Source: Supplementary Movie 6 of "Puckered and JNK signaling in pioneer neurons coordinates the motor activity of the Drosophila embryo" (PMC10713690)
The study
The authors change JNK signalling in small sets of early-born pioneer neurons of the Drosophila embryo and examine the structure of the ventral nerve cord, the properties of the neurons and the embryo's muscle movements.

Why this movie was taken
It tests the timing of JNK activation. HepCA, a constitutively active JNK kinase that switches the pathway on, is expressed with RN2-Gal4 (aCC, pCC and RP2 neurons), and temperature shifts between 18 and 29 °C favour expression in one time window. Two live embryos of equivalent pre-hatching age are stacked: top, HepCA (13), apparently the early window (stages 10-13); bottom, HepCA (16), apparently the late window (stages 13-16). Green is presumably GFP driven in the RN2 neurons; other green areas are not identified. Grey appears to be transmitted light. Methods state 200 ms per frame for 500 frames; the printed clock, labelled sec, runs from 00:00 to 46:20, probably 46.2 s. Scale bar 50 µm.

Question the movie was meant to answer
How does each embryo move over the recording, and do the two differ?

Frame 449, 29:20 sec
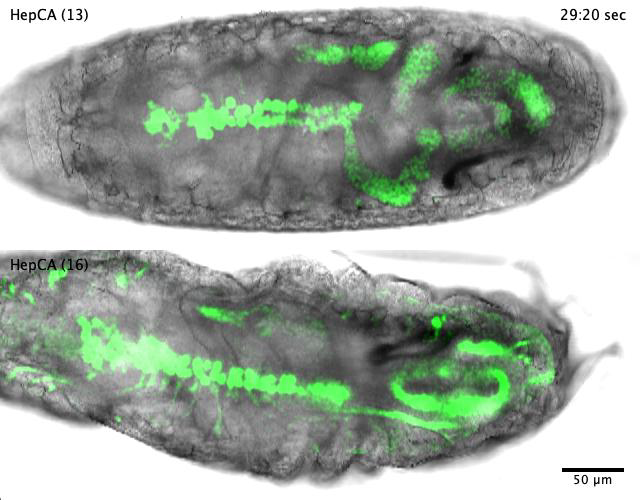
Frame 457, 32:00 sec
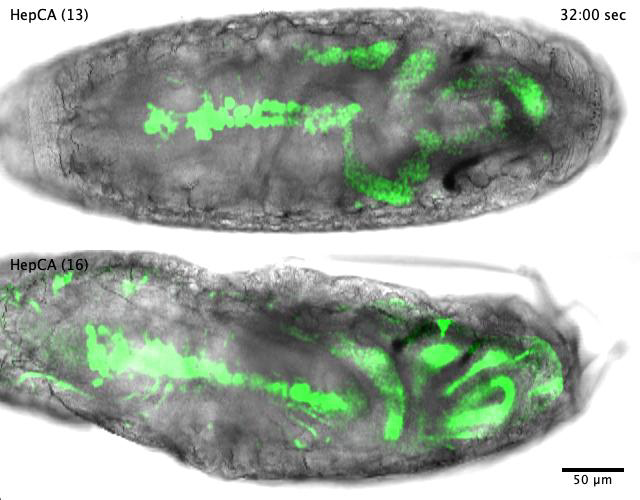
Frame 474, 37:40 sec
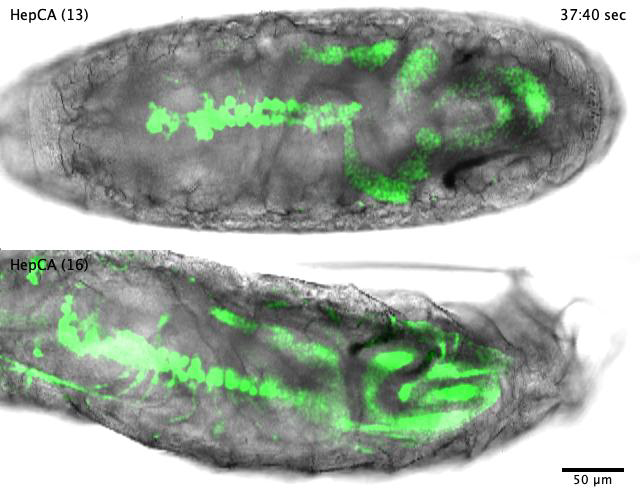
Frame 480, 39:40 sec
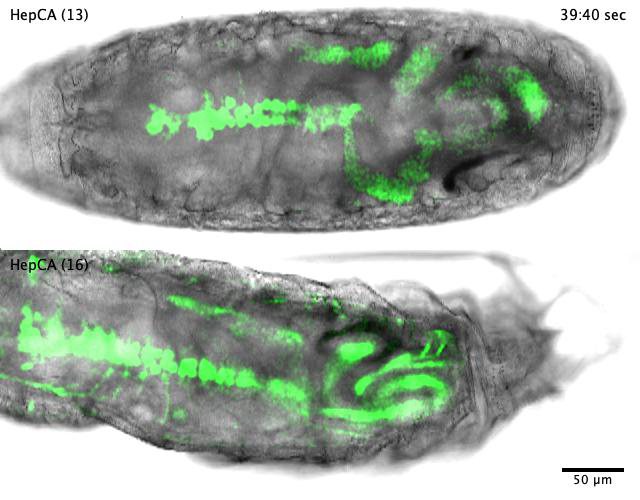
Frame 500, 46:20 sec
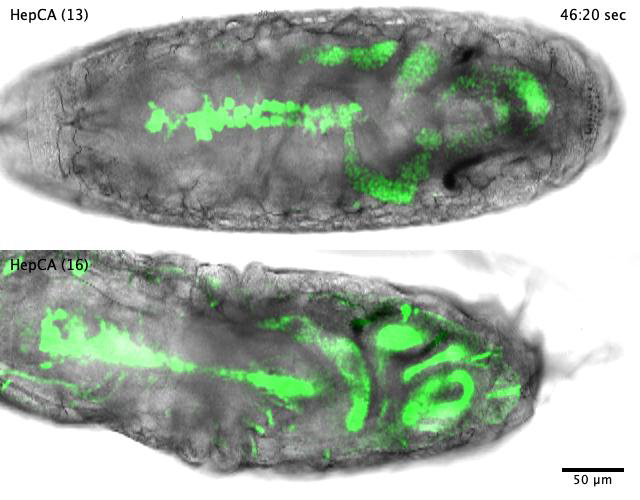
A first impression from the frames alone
The middle of the cord leaves focus and a gut limb enters behind it at the same phase of two successive hatching cycles. Seen: at 32:00 and again at 46:20, both a few seconds after a tail rebound, the middle of the labelled cord thins or disappears under a dark zone while its front and rear stay visible. A crosswise gut limb fills the space behind the cord both times. The earlier notes read the first case as a roll or bend; the recurrence was not pointed out. Inference: the front and rear clusters stay in view, so this is unlikely to be random focus drift. The passing contraction, or the displaced gut, may bow the cord in depth once per cycle. Pioneer and motor neurons would then be bent rhythmically as the animal first moves under load.

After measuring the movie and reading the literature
Nerve cord dips out of focus during hatching
In the one hatching fly larva filmed here, a short stretch of the nerve cord dropped out of view soon after each of two tail pulls, and in the only cycle filmed to its end the gap moved from rear to front, roughly together with the body's contraction wave.

What is missing comes first: the movie is a single optical plane, no other movie shows a live cord in a hatching animal, and the gap does not coincide exactly with the body fold. So bending in depth, its cause, and any role of HepCA are untested.

The observation itself holds, in one embryo. As the HepCA(16) larva leaves its shell, a stretch of labelled cord thins to a line and vanishes after 2 of 2 tail rebounds in which the cord was in plane. Width measurements show no gap in frames 443-456. It opens at frame 457 near x = 248 and moves forward to x = 149 by frame 463, about 65 um/s at the 200 ms frame time. Rear columns recover first. It is therefore a moving gap rather than a fixed loss of the middle, in 1 of 1 completed cycle. It reopens at 499 and the file ends at 500, so the second cycle confirms only the onset, which was nearly simultaneous over the columns affected.

Gap onsets are 42 frames apart, each about 12 frames after the rebound midpoint, though 13 and 17 frames after the tail is furthest forward, so 'same phase' is approximate. The crosswise gut limb appears about 5 frames before the gap in 2 of 2 cycles and lies behind the missing stretch, so it does not hide it.

A lower-flank fold moves forward over the same period, but the gap runs 50-75 px ahead of it in frames 457-461. The best-supported explanation, inferred, is that the wave or viscera pushed ahead of it tilt or displace the cord locally. Overlying gut or yolk, seen as a dark zone beside the gap, is not excluded. Focus drift occurs elsewhere but affects whole regions. A weaker, stationary thinning inside the shell at frames 33-36 shows that neither hatching load nor a travelling wave is needed for some mid-cord loss. The nearly motionless HepCA(13) embryo shows no comparable loss in its evenly labelled cord.

The source paper uses the movie for muscle coordination (Fig. 7f); I found no mention of cord motion in the text or supplements searched. The nearest paper opened, PMC12214772, already states that the larval CNS bends and compresses during crawling, and PMC10303936 that this is out of sync with external movement. What is left is the hatching setting and the forward-moving gap in one animal. Sun and Heckscher 2016 was not opened and may cover more.

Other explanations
1. Occlusion by the crosswise gut limb: under 5%. It lies behind, not over, the missing cord.
2. Occlusion by other gut or yolk (dark zone): about 15%. For: a dark patch sits beside the gap in frames 455-460. Against: grey level is only weakly correlated with cord width at zero lag (0.12; at other lags it reached -0.48, so this is weak evidence either way). If the embryo was glued ventral side down on the inverted microscope, as the live-imaging Methods say (mounting of this embryo is not stated), gut lies beyond the cord. Not excluded.
3. Whole-animal roll or bend: about 12%. The animal is moved and tilted in frames 436-500; a rigid roll alone would not make a local gap.
4. Stage or focus drift: about 5%. Real elsewhere (frames 38-90, 384-432), but it changes whole regions.
5. Display threshold or bleaching: under 2%; signal recovers by frame 472.

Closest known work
Nearest opened: PMC12214772, volumetric two-photon imaging of crawling larvae. States that the brain rotates about all axes, bends and compresses, is deformed during crawling and body bending, with cell bodies displaced many diameters; stride phase is defined by brain motion. Same: CNS deformation tied to the peristaltic cycle. Left as new: hatching, and a local gap moving forward along the cord (1 cycle, 1 animal), not mentioned in the passages read. It also says the brain is relatively still for most of the cycle, which fits a brief event.
PMC10303936 (opened): peristaltic crawling induces 3D rotation, translation and deformation of the brain, out of sync with external movement, citing Sun and Heckscher 2016. The out-of-sync statement fits the offset between gap and fold.
Sun and Heckscher 2016 (JoVE, PMC5226325): NOT opened; known only through citations, probably closer still, and could remove the remaining novelty.
PMC9199175 (opened): larval crawling mechanics; keyword search found no visceral or cord displacement.
PMC6624193, PMC3616270: seen in searches only.

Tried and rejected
Argmax of flank texture as fold position jumped between static textures; replaced by a path fit, itself weak. Automatic deepest-dip search locked onto fixed bead gaps; replaced by a width threshold. Regression speeds from column onsets (17-18 px/frame) used irregular onsets; not relied on. Green area in a fixed box for limb entry was contaminated by cord tail and gut; component boxes used instead. First top-embryo control used wrong rows; redone. Lagged width-texture and width-grey correlations gave no clear reading. In-shell frames: brief stationary thinning, no wave.

